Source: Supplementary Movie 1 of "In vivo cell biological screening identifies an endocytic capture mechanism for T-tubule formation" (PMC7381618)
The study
The authors use living zebrafish embryos, with confocal imaging and electron microscopy, to study how skeletal muscle fibres develop the T-tubule system, a surface-connected membrane system that carries action potentials into the fibre.

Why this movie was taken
It is part of the basic description of muscle development in unperturbed transgenic embryos. The text indicates the EGFP-CaaX line (the movie legend does not name it), a general membrane marker that labels the sarcolemma (the muscle fibre's plasma membrane) and T-tubule membrane; the paper describes expression in all cells. It is shown in greyscale: brighter means more marker. Single panel, live confocal timelapse of an anaesthetised embryo mounted in agarose. The printed clock gives hours post fertilisation (hpf), from 18:00 to 30:55 hpf; the frame interval and scale are not stated. Red and blue arrows were added by the authors to point out features and are not signal. The black corners are outside the imaged field.

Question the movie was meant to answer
How does the distribution of labelled membrane in and around muscle fibres change over this period, and when and where do any changes appear?

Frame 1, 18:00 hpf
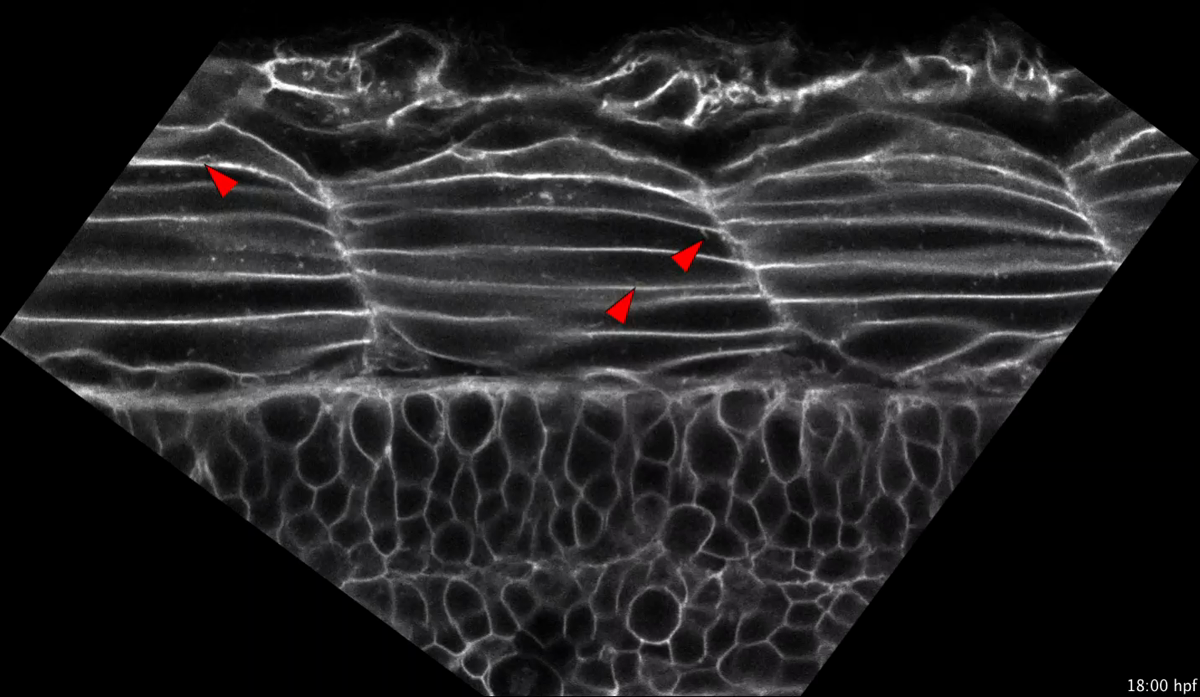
The trunk of this zebrafish embryo is building its first muscle. Elongated muscle cells span each somite and anchor end to end at the oblique somite boundaries, the future myosepta. Skin lies on their outer side, and on the inner side is a packed epithelium that is probably the neural tube, whose large rounded cells deeper in may be preparing to divide.

In a mature fibre, T-tubules run inward from the sarcolemma at regular sarcomeric intervals. They carry the action potential to the sarcoplasmic reticulum, so calcium is released throughout the fibre almost at once. Because EGFP-CaaX labels the sarcolemma and any tubules derived from it, the movie can show when and where surface membrane enters the fibre.

At 18 hpf the fibres have already elongated and attached, and their sarcolemma is beginning to send out membrane, but without any transverse order. EGFP-CaaX is concentrated in mostly smooth, continuous sarcolemma, while fibre interiors carry only weak, diffuse signal with no cross-striations. The authors' arrows mark short, irregular membrane elements next to the sarcolemma, which they describe as unstructured tubules: a hooked piece lies against one fibre's border, and a short spur leaves another border beside a somite boundary and points into the fibre. A few small bright spots also lie inside fibres. These spots could be endocytic or trafficking compartments; one frame cannot show whether they connect to the surface or contribute to T-tubules.

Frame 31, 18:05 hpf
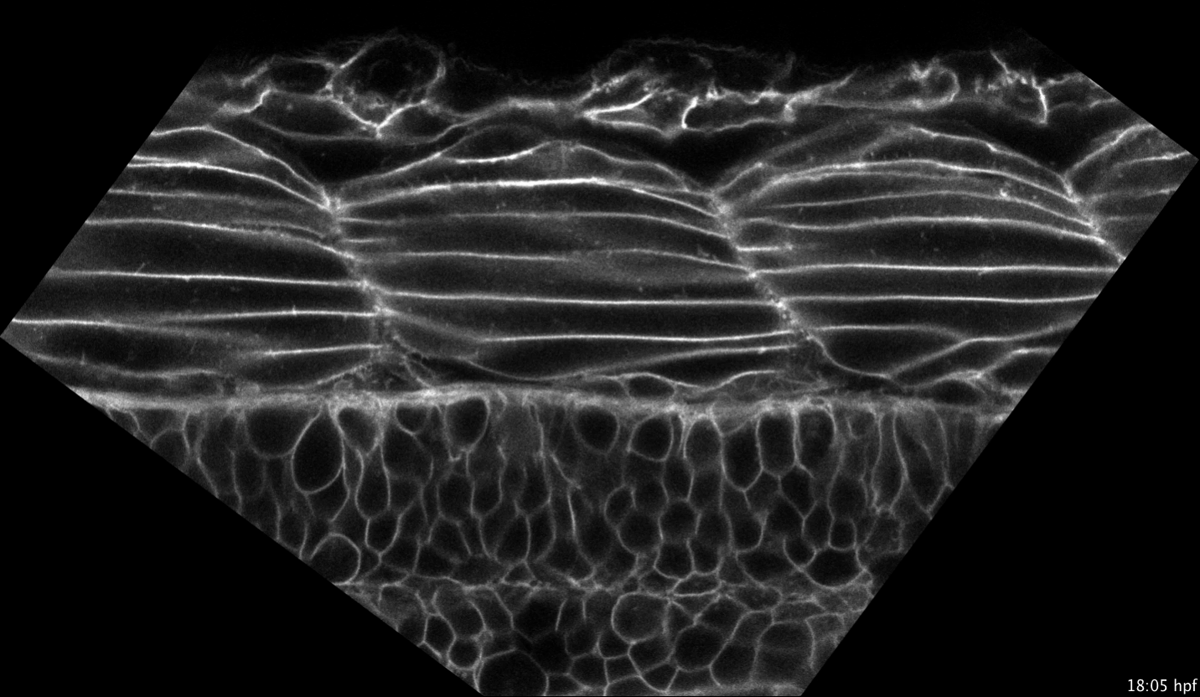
The fibres have not begun a regular transverse system in these five minutes: EGFP-CaaX still outlines long, mostly smooth sarcolemma, and the interiors remain weakly labelled, without striations.

Irregular membrane inside the fibres has changed instead. The spur beside the somite boundary and the cluster of bright spots in an outer fibre are no longer seen in their 18:00 positions. In the fibre that held the spur, short hooked pieces now lie near its opposite border, and other small spots and short spurs appear in neighbouring somites. Rapid endocytic tubulation and trafficking could do this, but so many fibre borders and neural epithelial outlines differ at once that a shift in optical plane is likely, so turnover cannot be claimed. What holds across both planes is that internal membrane is sparse and irregular, not arranged at sarcomeric intervals.

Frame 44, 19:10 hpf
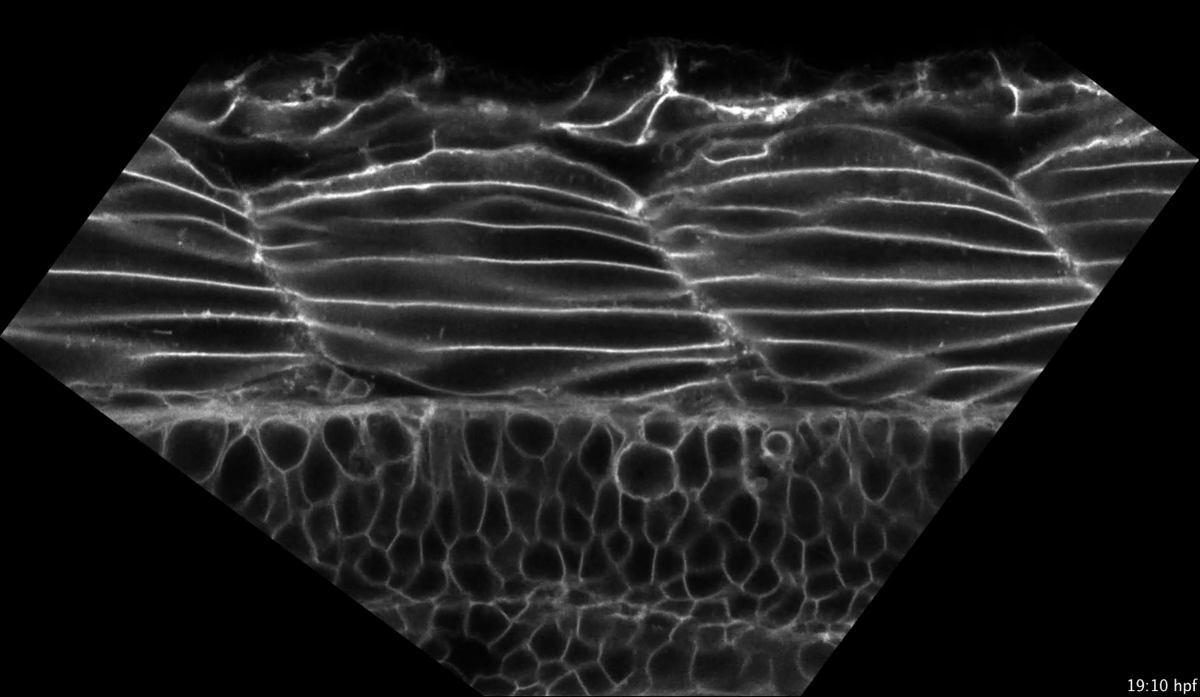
The outermost fibres, probably the superficial slow muscle, show the clearest change. By 19:10 their sarcolemma is rougher and more strongly labelled. Small bright points and short ticks lie just beneath it, some seemingly in a loose row. These may be early inward tubules, but focus could contribute, and nothing spans a fibre. Deeper fibres keep smooth borders and unstriated interiors; the few spots and short rods there come and go, as transient endocytic tubules or carriers would. One short rod now lies lengthwise in an inner fibre, so internal membrane is not restricted to a transverse orientation.

Beside one somite boundary, two short membranes join into a tapered finger that persists for much of the hour, favouring a cell tip wedged between fibres over a tubule there.

In the probable neural tube, rounded cells appear and disappear near the central seam, consistent with apical mitosis. A small bright ring with debris near its outer edge could be a dying cell.

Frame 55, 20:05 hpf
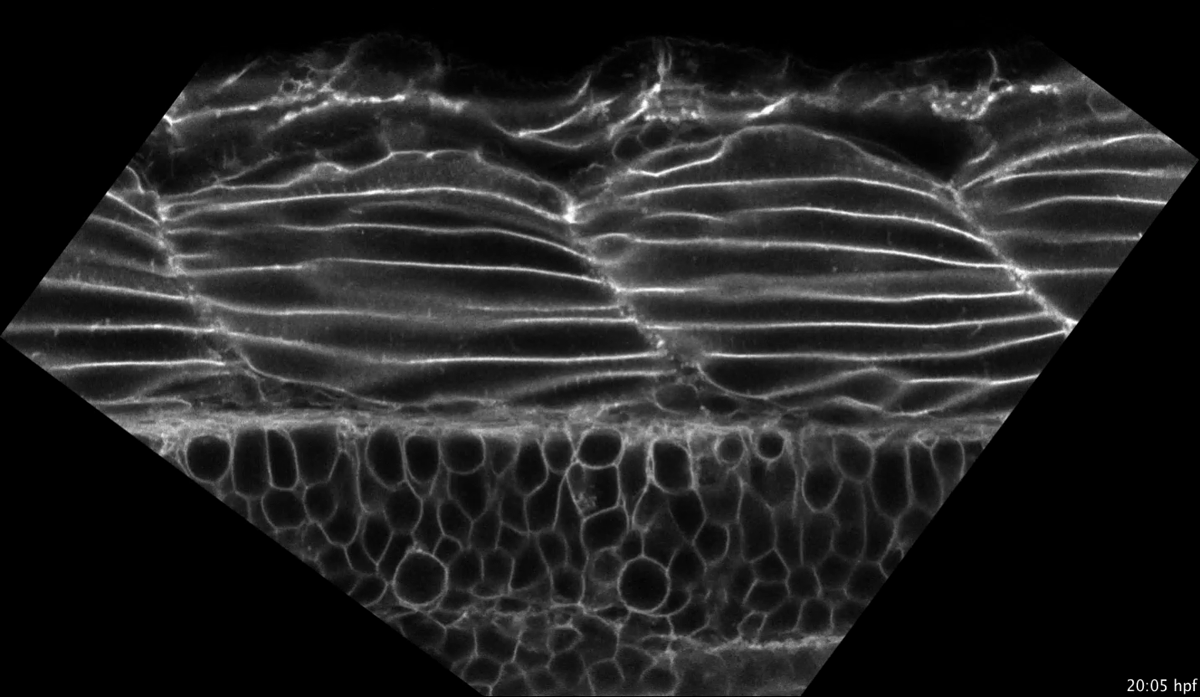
Evenly spaced membrane inpocketings are starting in both outer and deep fibres. In the outermost fibre of the more anterior full somite, probably slow muscle, short EGFP-CaaX ticks stand off the inner sarcolemma from about 19:20 and form a regular row by 20:00–20:05. The innermost fibre of that somite, beside the neural epithelium, gains its own fine comb along one border from about 19:45–19:55, clear at 20:05. The two rows differ in spacing by only about a tenth, so sarcomere-scale structure probably sets both. Neither row crosses its fibre, so these are early inward tubules rather than a network, and most wider deep fibres stay unstriated.

Unordered membrane remains short-lived: the lengthwise rod is gone by 19:20, and a short upright tubule seen at 19:30 is missing five minutes later, through retrieval, movement or loss of focus. The wedge beside the somite boundary persists, further supporting a cell tip.

The somites slide together beneath relatively stationary skin with little change in fibre length, probably through trunk growth or straightening. The outermost fibre's outer border becomes more scalloped, and small cells or protrusions appear above it, perhaps deforming it. Vesicle-rich clusters appear in or under the skin; their identity is uncertain.

In the probable neural tube, new round cells appear near the seam, supporting continuing apical divisions.

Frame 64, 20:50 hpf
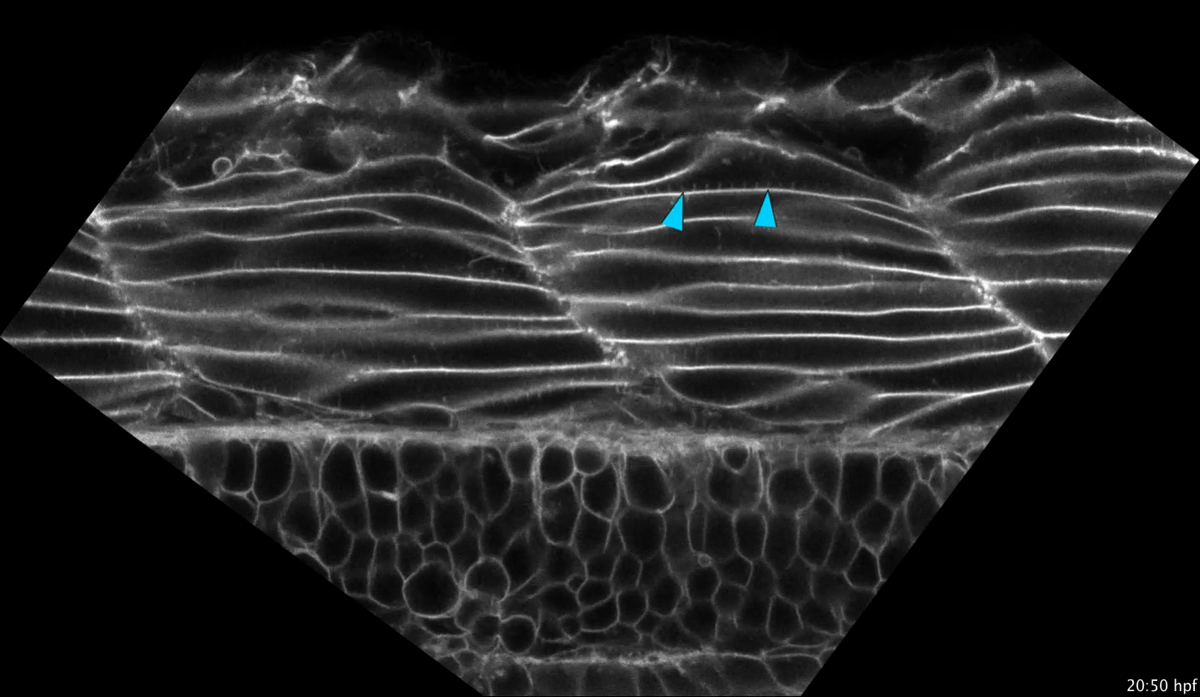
The next posterior somite is now forming its own periodic membrane inpocketings, in its outermost fibre, probably slow muscle. Faint beads of EGFP-CaaX line this fibre's inner sarcolemma from about 20:25, and from 20:35 to 20:50 they are a row of short, evenly spaced ticks, marked by the authors' arrows as the first tubules with regular spacing. The ticks project from the shared border into the outermost fibre and stop well short of its far side, so these are nascent tubules rather than a network. Their regularity, held across consecutive frames, argues against random trafficking spots. Spacing is probably set by the underlying sarcomeres, though those are unlabelled, and the paper's proposed mechanism is endocytic capture of tubules; this movie cannot show the machinery.

This is the clearest row so far but not the only one. The outermost fibre of the more anterior somite keeps the fainter row it had by 20:05, consistent with older somites maturing first, although focus limits the dating. Deep fibres take part too: the innermost fibre keeps its comb, and in one narrow mid-depth fibre faint regular lines bridge both borders around 20:15–20:35, where the path inward is very short. Wide deep fibres mostly lack rows, so onset differs from fibre to fibre rather than following depth.

The somites keep sliding past the skin, while rounded cells near the neural seam change in number and position, consistent with continuing division.

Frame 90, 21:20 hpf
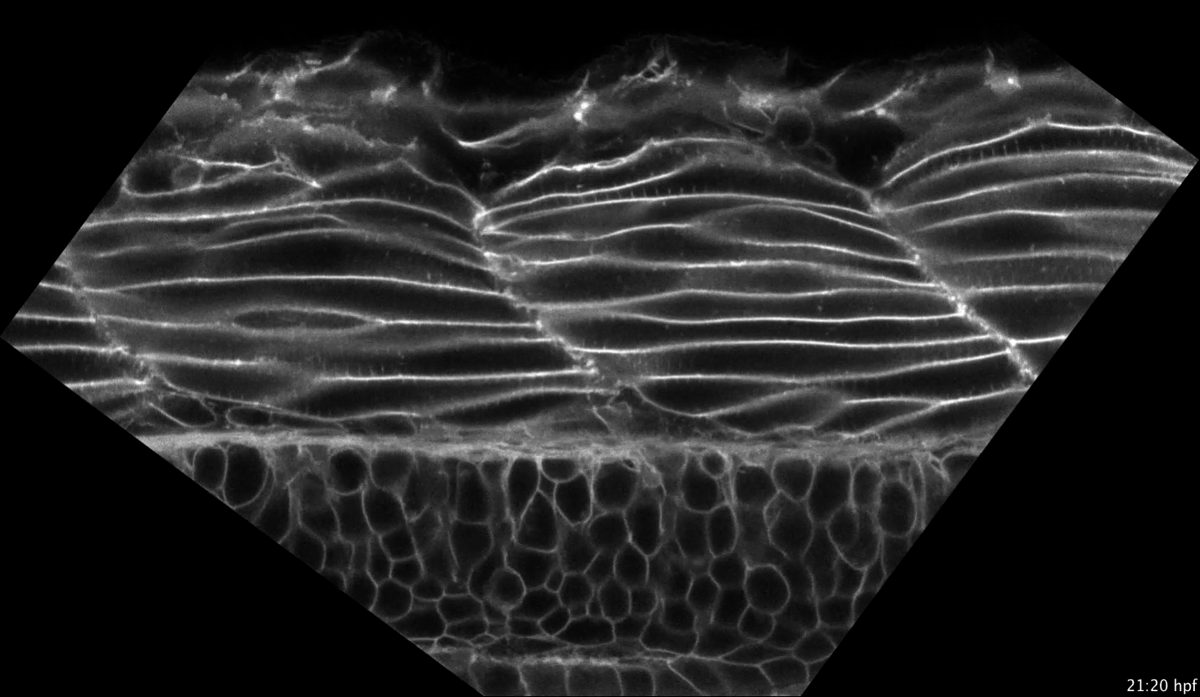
The outermost fibres, probably slow muscle, are keeping their tubules and adding to them. In the middle somite the evenly spaced ticks of EGFP-CaaX remain on the outermost fibre's inner border through 21:00 and 21:20 while the somite slides past the skin, so they move with the fibre and are too long-lived for passing endocytic carriers. By 21:20 a similar row is clear in an outer fibre of the next posterior somite, so neighbouring somites probably follow a similar schedule, though a better focal plane may have helped reveal it.

The ticks project mainly to one side of the shared border, which suggests that each fibre controls its own invagination, perhaps once its sarcomeres can anchor tubules. Outer ticks are still short, so initiation is outpacing inward growth there.

Deep fibres are also organising their membrane. Regular ticks line borders of the innermost fibres beside the neural epithelium, and close to one somite boundary faint transverse lines stand across part of a deep fibre. Most wide deep fibres remain dark, so the muscle is mixed at every depth rather than led only from outside.

In the probable neural tube, large rounded cells near the seam are replaced by others, consistent with continuing division.

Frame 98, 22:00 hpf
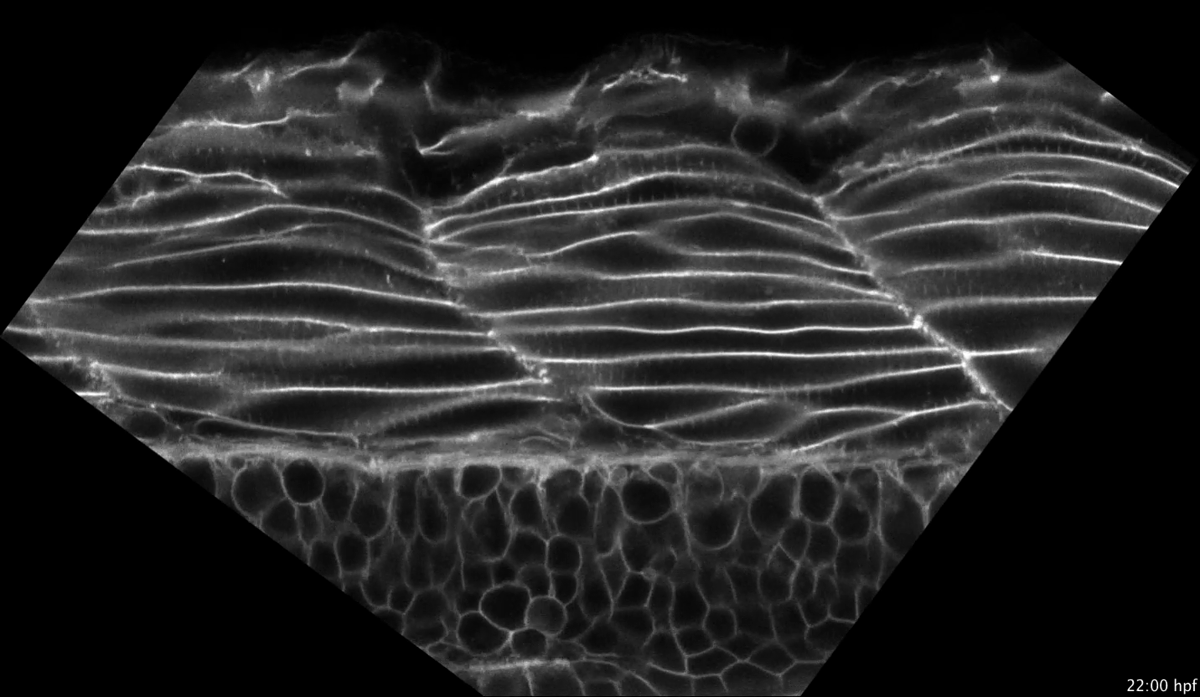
The muscle is adding transverse membrane in outer and deep fibres alike. The outer fibres of the middle and next posterior somites keep their evenly spaced EGFP-CaaX ticks through 22:00, now along longer stretches of border. Several deep fibres, probably fast muscle, strengthen the rows they already had: combs beside the neural epithelium become crisper, and the lines near one somite boundary grow more distinct. A mid-depth fibre also shows faint lines across a hazy stretch, where the section probably grazes its surface.

Most tubules remain short and the cores of the wider fibres dark, so many sites are starting without yet joining into a network.

Other internal membrane is short-lived: a small ring in a middle-somite fibre appears at 21:55 and is gone by 22:00. A large endocytic vacuole could do this, but so could a passing focal plane. The somites keep sliding past the skin, and rounded neural cells change position near the seam, as before.

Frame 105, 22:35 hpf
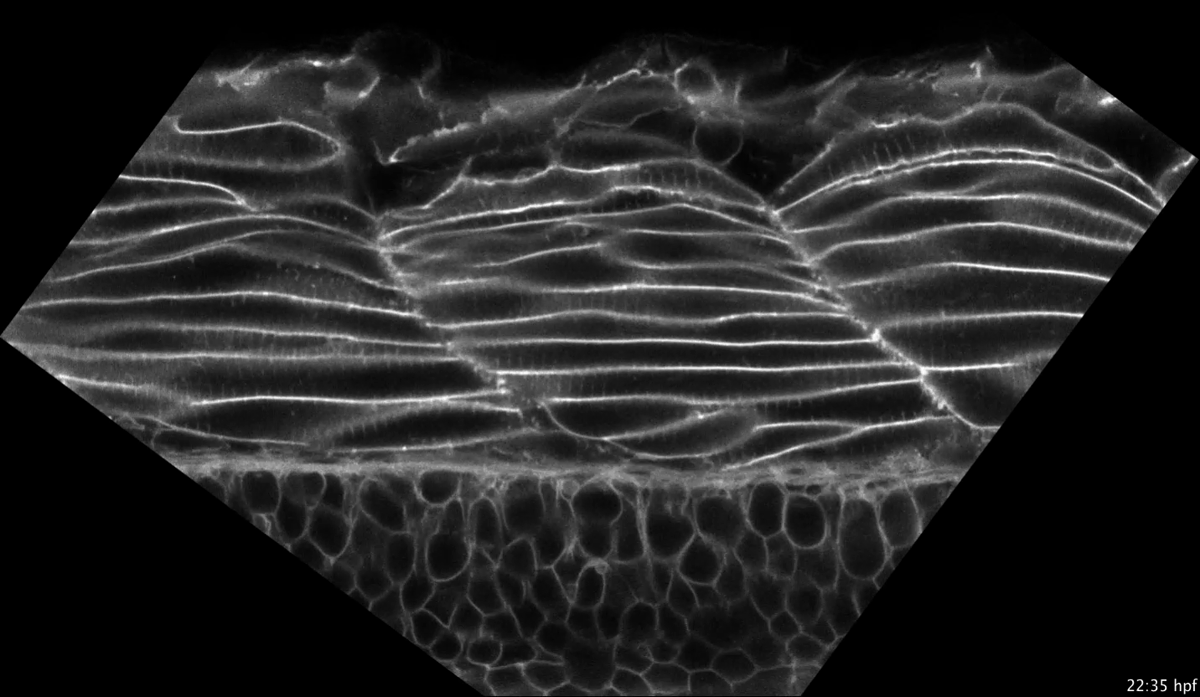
Some outermost fibres, probably slow muscle, now carry tubules that reach well into the fibre, beyond the short starts that dominated before. In the next posterior somite, short ticks on the outer fibre at 22:00 are replaced from about 22:15 by a row of longer, evenly spaced transverse lines of EGFP-CaaX, held through 22:35. The middle somite's outer fibre shows a similar row crossing much of its visible width. Fibre outlines here also shift, so a better optical plane may exaggerate the lengthening, but the row's persistence supports stable tubules, probably held at sarcomeric positions.

Deeper, probably fast fibres keep shorter, fainter ticks along several borders, so their wide cores remain unpenetrated. A branched internal membrane in one deeper fibre at 22:10, with a similar fragment nearby at 22:15, is gone by 22:25. It lacks the rows' spacing and stability, and is more likely an endocytic tubule or carrier, unless it left focus.

In the probable neural tube, a brightly outlined cell appears at 22:30 and is gone by 22:35; division, death or a focus shift are all possible.

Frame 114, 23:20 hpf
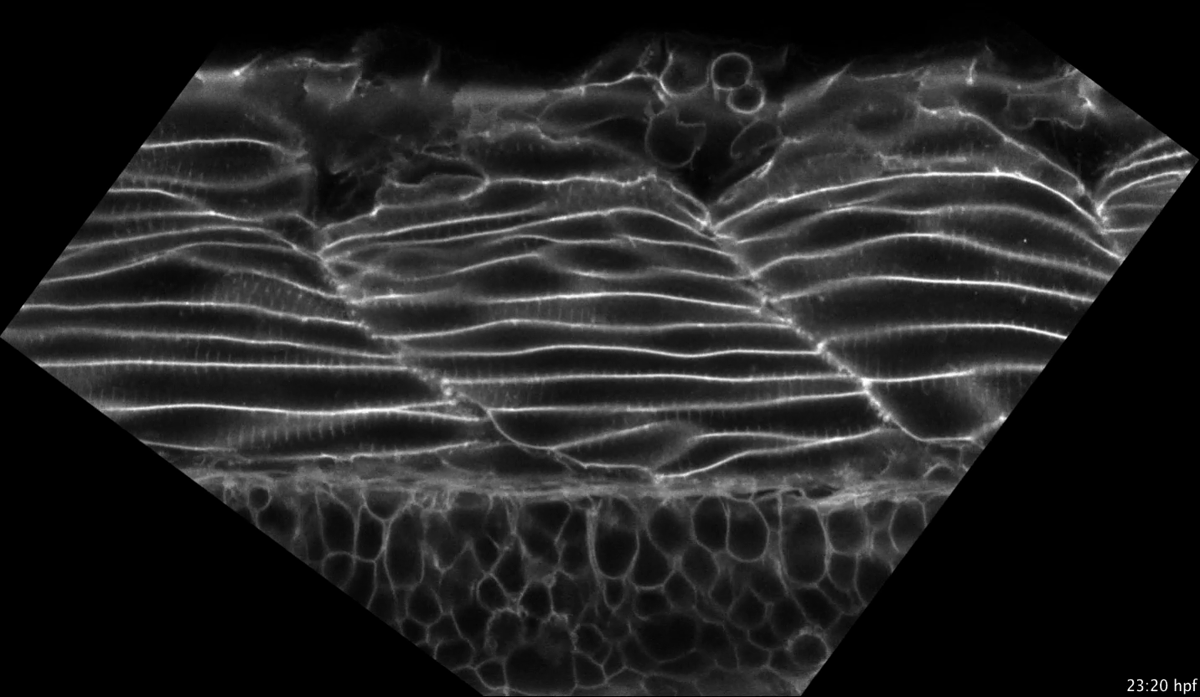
Deeper fibres, probably fast muscle, are strengthening their transverse system. By 23:20, evenly spaced EGFP-CaaX ticks line several deep borders, including those nearest the neural epithelium, and one mid-depth fibre of the anterior somite shows a dense striated patch. That patch probably lies where the optical section grazes the fibre surface, exposing many tubule sites at once. Neighbouring fibres cut through their middles keep dark cores, so most tubules probably remain peripheral.

In the posterior somite, the outermost fibre keeps its long transverse lines until about 23:05, then they become hard to see. Its paired inner membranes merge into one and its outline changes at the same time, so a shifting plane explains this better than tubule loss. Scattered spots in deep fibres change between frames, unlike the rows, as mobile endocytic carriers would.

In the skin region, a rounded cell or large bleb appears, with a smaller one beside it by 23:20; division, blebbing or extrusion are possible.

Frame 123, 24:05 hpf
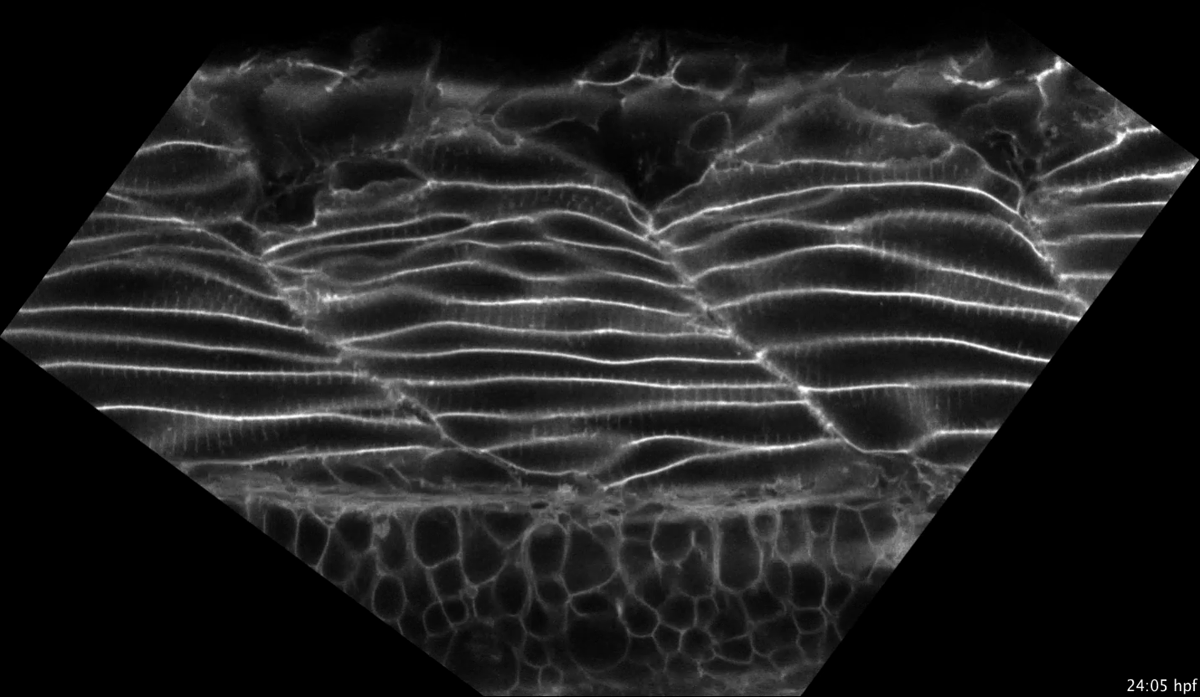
Deeper fibres, probably fast muscle, keep adding tubules and lengthening their rows. In the posterior somite, faint fringes on mid-depth borders at 23:20 become distinct, evenly spaced EGFP-CaaX combs by 23:45 and remain through 24:05. Where one of these fibres narrows, faint transverse lines reach across much of its visible width. This could mean inward growth or tubules meeting from opposite sides, but a section grazing the fibre surface would look similar. The widest fibres still have dark cores, so penetration remains incomplete.

The outermost fibre of this somite again shows regular transverse lines by 24:05, supporting the view that its earlier fading was a focal effect rather than tubule loss. By contrast, a short rod in a deep fibre at 23:25 is gone by 23:35, as expected for a mobile endocytic carrier or one leaving focus.

The paired rounded bodies in the skin disappear by 23:35; shedding or movement out of plane could explain this. The somites continue sliding past the skin.

